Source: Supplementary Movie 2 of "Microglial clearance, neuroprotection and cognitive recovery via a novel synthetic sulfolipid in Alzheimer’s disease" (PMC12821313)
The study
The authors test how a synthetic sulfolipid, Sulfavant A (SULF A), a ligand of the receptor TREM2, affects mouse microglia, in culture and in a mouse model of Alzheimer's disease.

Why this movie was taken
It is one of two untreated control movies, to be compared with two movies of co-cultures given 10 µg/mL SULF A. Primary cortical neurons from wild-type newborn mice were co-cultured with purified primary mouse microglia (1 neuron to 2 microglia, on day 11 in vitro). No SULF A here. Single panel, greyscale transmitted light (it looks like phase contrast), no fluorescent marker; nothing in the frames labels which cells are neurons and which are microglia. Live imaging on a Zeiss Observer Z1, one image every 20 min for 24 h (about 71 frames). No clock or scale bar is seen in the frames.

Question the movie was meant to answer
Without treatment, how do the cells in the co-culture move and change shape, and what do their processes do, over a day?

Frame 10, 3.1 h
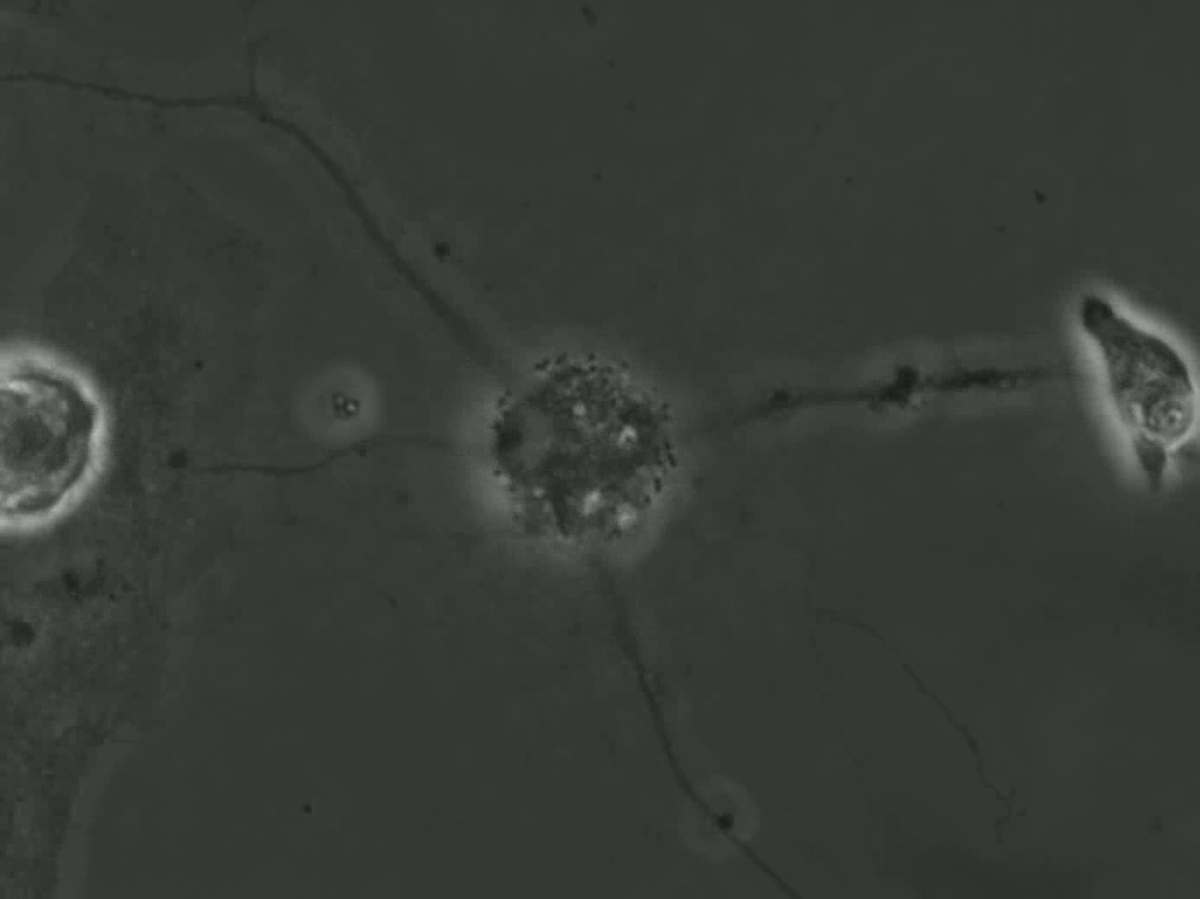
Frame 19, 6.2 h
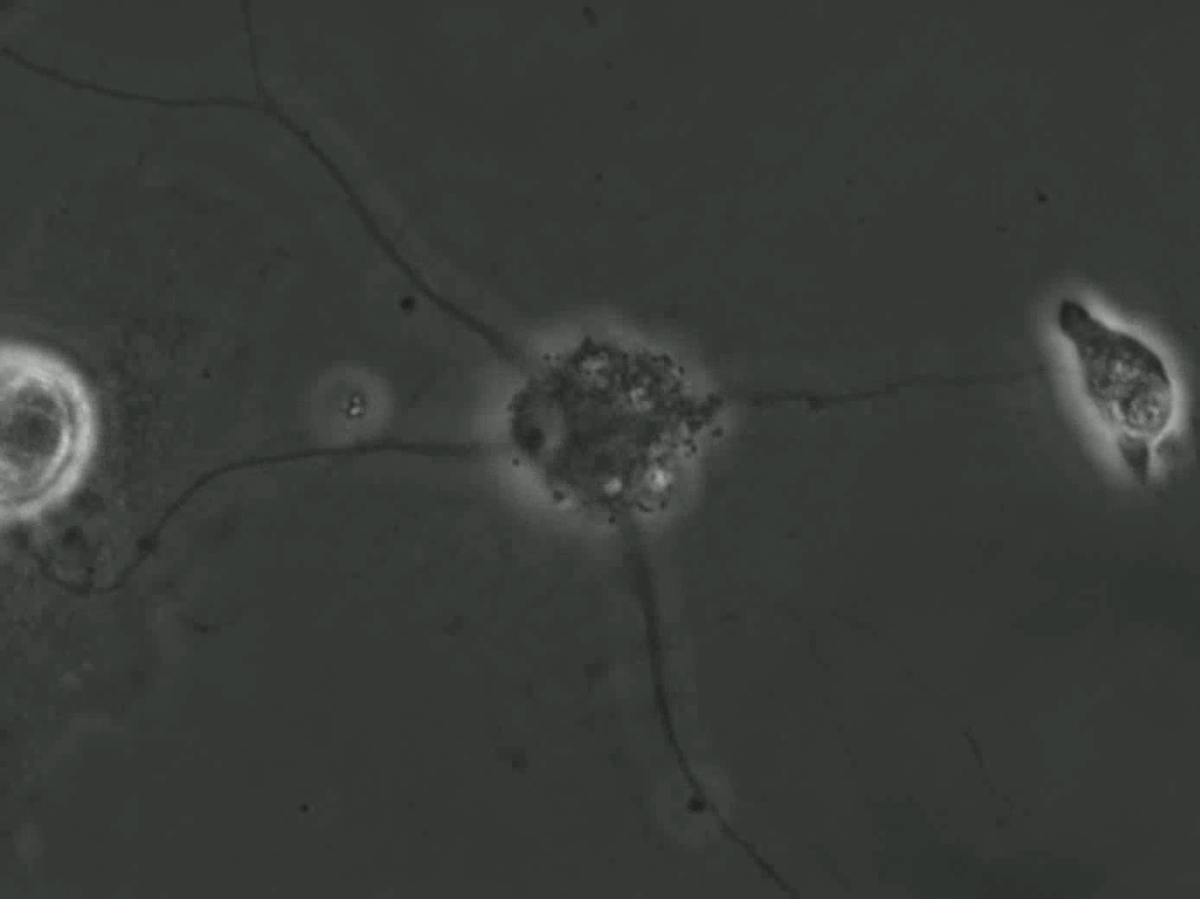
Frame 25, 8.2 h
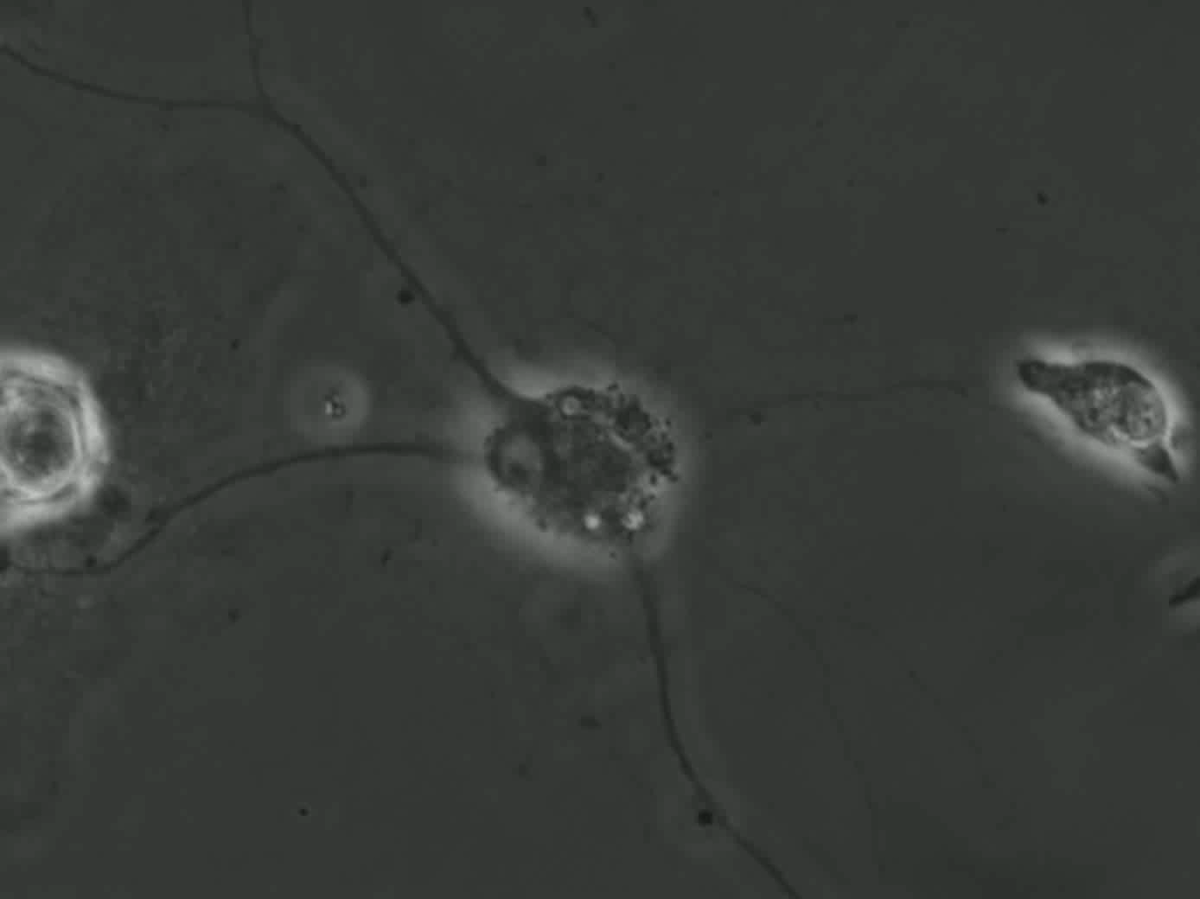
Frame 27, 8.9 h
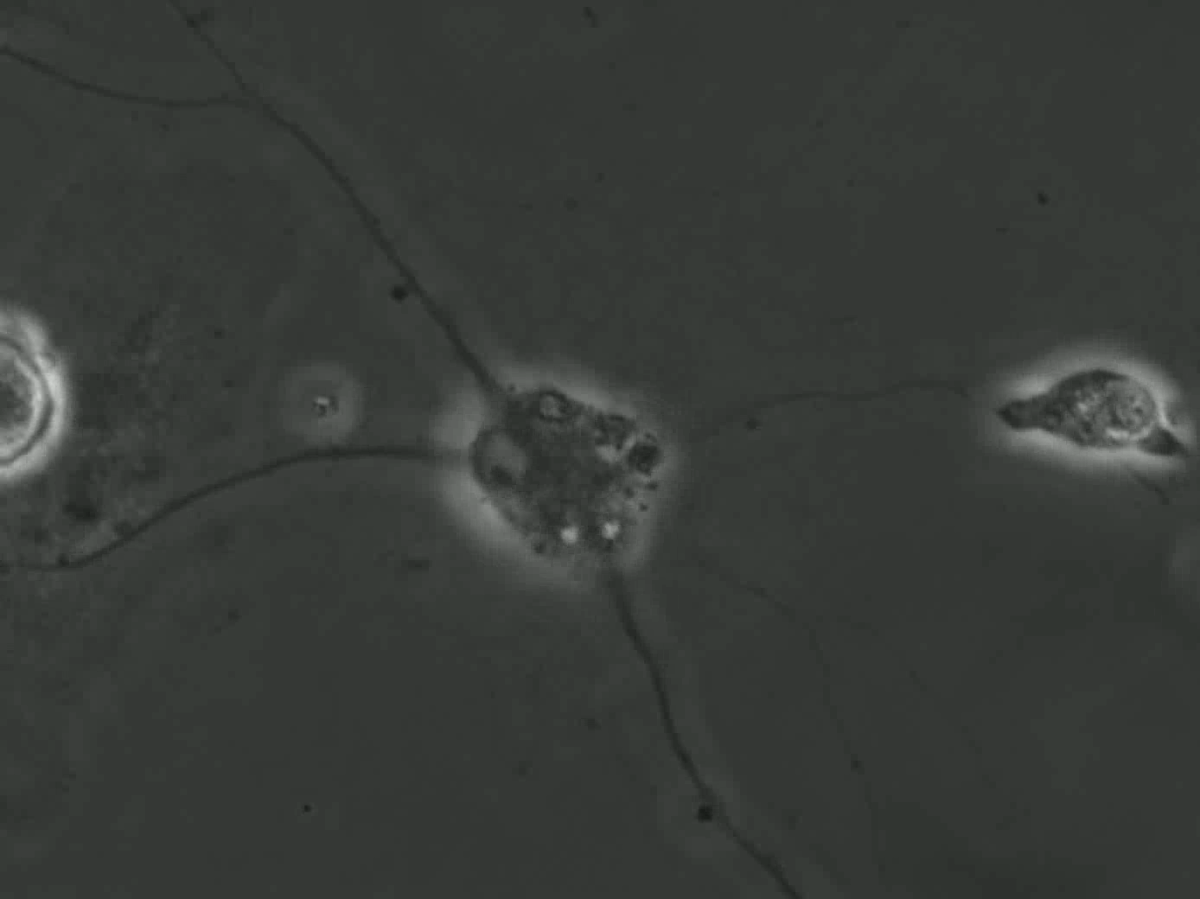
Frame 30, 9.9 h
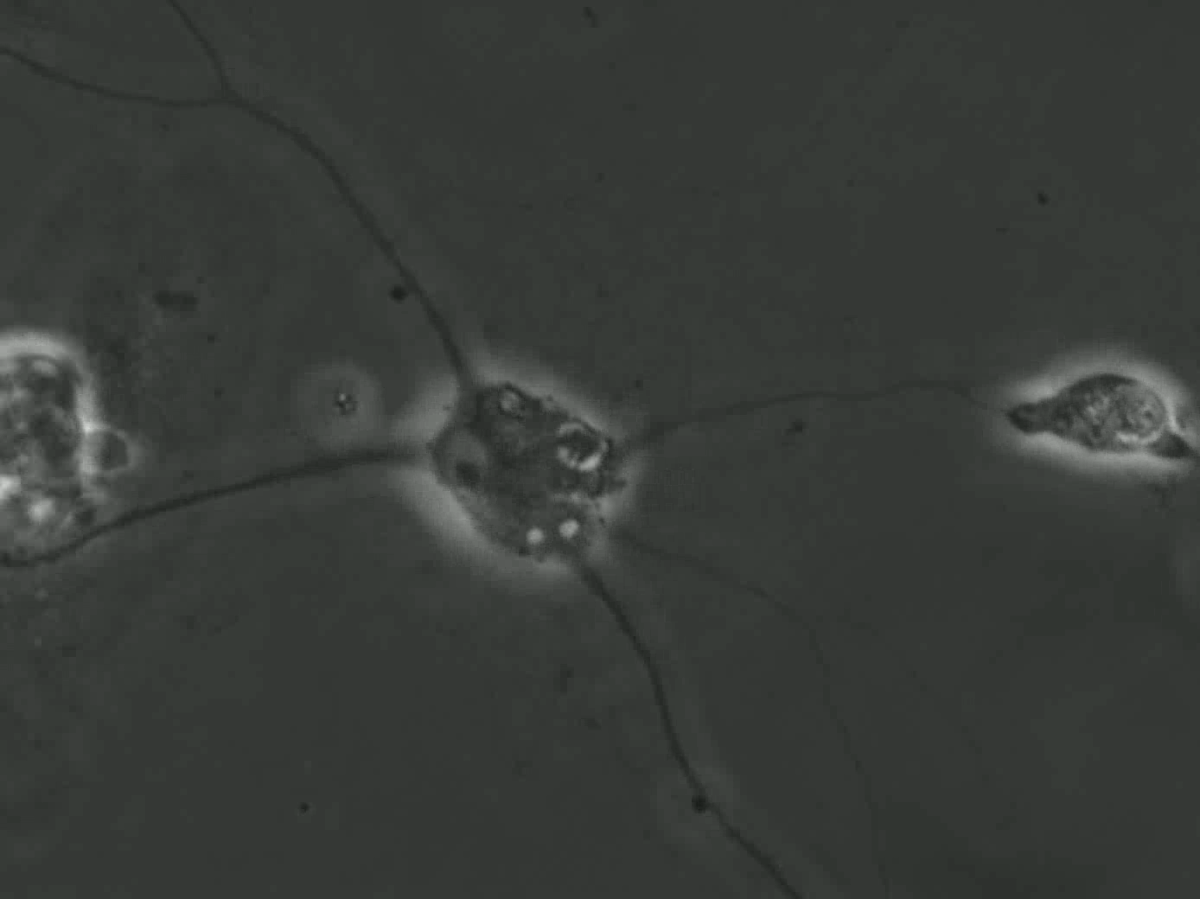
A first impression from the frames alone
Process thickening seems to accompany or precede the direction of body movement, through two reversals. Seen: (1) the process toward the tapered cell darkens from about 2.1 h, and the body moves that way until 4.4 h. (2) The opposite process extends and thickens from about 4 h to 9.6 h, and the body travels that way from about 8 to 17 h. (3) The rear processes thicken after 18.5 h, while the body stalls and then slips slightly back toward them. Inference: calibre may report a tug-of-war in which the process receiving cytoplasm or microtubules becomes the next leading process. Leading-process selection is known in migrating neurons, but repeated switching with calibre as a predictor would be testable. Three episodes in one cell can be coincidence, and the first swelling may be debris or collapsing structure.

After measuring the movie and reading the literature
Thickening branches and a back-and-forth nerve cell body
In one untreated culture a nerve-like cell body moved one way, reversed, then crept back; branches on the new side clearly thickened before only one of these three moves, and other branches thickened without the body following them.

The claim that a thickening branch forecasts where the body goes holds clearly in 1 of 3 episodes of one cell. The tests it most needs, many reversing cells, longer recording and labels, could not be run: no other cell in the four movies reverses.

The movement is real. The nucleolus, read from enlarged crops, moves right by about 60 pixels until 4.8 h, left by about 257 pixels until about 19 h with a pause midway, then right again by about 32 pixels. A texture centroid agrees, and drift is far too small to matter.

In the first episode the shaft does not swell: it is wide from the start, and the dark parts are separate lumps that slide into the body. In the second, the left process thickens from about the time of the turn, but how far it leads the fast run depends on the tracking: half-rise falls before the run in two windows and after it in three. In the third, two rear branches about double before the last turn and keep rising, while a neighbouring branch in the same frames stays flat, which rules out focus.

Other measurements speak against choice by calibre. The lower branch thickened early while the body moved away, though focus was still settling. The left process thickened again just before the body left it, and stayed thick while the body paused. The upper process thickened with or after movement. Delays differ between branches. In none of the three other movies is the pattern clear: branches thicken around a nearly still body in other4, and in other1 the body follows one thickened side and ignores another.

One rear branch thickens first at its far end: threefold there when the near end has gained 30%. The middle fills last and the near end in between, so this is not a simple inward wave. Inward traffic, contraction or another cell's fibre along the branch are all possible, and all untested.

Fig. 2C of the paper appears to show the last hours of this field but only outlines the microglia; neurite calibre and body movement are not discussed. The nearest known work is swelling and pulling of the leading process before body movement; widening waves and inward microtubule flow are also known. What remains new is a single turn in a single cell. The best reading is ordinary remodelling and pulling.

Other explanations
(1) Calibre selects the next leading process (first reader): fits episode 3, loosely episode 2; episode 1, L (f5-21), W (f50-59) and U (with or after movement) do not. About 0.07.
(2) Another cell's neurite or a glial sheath creeping along B toward the body: dark, spiky thickening enters from the frame edge and the far end clears later. Early near-end filling is against it as sole cause. Not excluded without a label. About 0.2 for episode 3.
(3) Passive shortening and fattening as the body approaches: in B, a 32 px slip against nearly fivefold is too small, and the rise starts before the slip. In W it is weaker evidence than I first gave, because much of the rise falls after f25 in three windows. Possible contributor to W, not B.
(4) Zippering of neighbouring branches: the branch point moves outward late and can thicken near B and R; not far B.
(5) Focus or display: excluded for episode 3 by flat L; possible for f1-8, which also weakens the early L counter-case.

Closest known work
NEAREST OPENED: PMC7490296 (passages), with PMC5532600 (passages): swelling of the proximal leading process precedes body or nuclear movement, and leading-process tension pulls the body. Same: thickening before movement. Differs: migrating young neurons, proximal swelling. Left as new: only that, in one older multipolar cell, two rear branches thickened before 1 turn, one of them first at its far end.
PMC4805541 (passages): actin waves from body to tip transiently widen neurites and raise transport. Differs: outward, decay within about 30 min, outcome is neurite growth.
PMC9635824 (passages): microtubule array flows to the body at about 0.53 µm/min in young neurites. The outer-half B rate would be about 0.5 µm/min at the estimated scale, a loose match only; no body displacement in the passages read.
Abstracts only: PMC5478281 (axon zippering), PMC1950908 and PMC3236753 (interneuron migration). PMC13538037: word search only, returned methods.

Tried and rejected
Tests that could not be run: many cells with reversals (only one cell reverses in four movies); recording beyond 24 h, so the predicted full reversal toward the rear branches is untested; labels for volume, microtubules or cell identity; a second reading of the nucleolus. Came out against: one common lag; W lead on re-tracking; followed-side rule in L, late W and other1 left; movement in other4. Methods dropped: texture mask leaking into halo; body-centred polar kymograph confounded by halo; windows that lost their process (L at f1-2; U after f48, R when the tapered cell enters, Bp after f58; inner W x310 near f17). Raw calibre-velocity correlations carry slow trends and were replaced by growth-rate ones, still one cell and uncorrected.

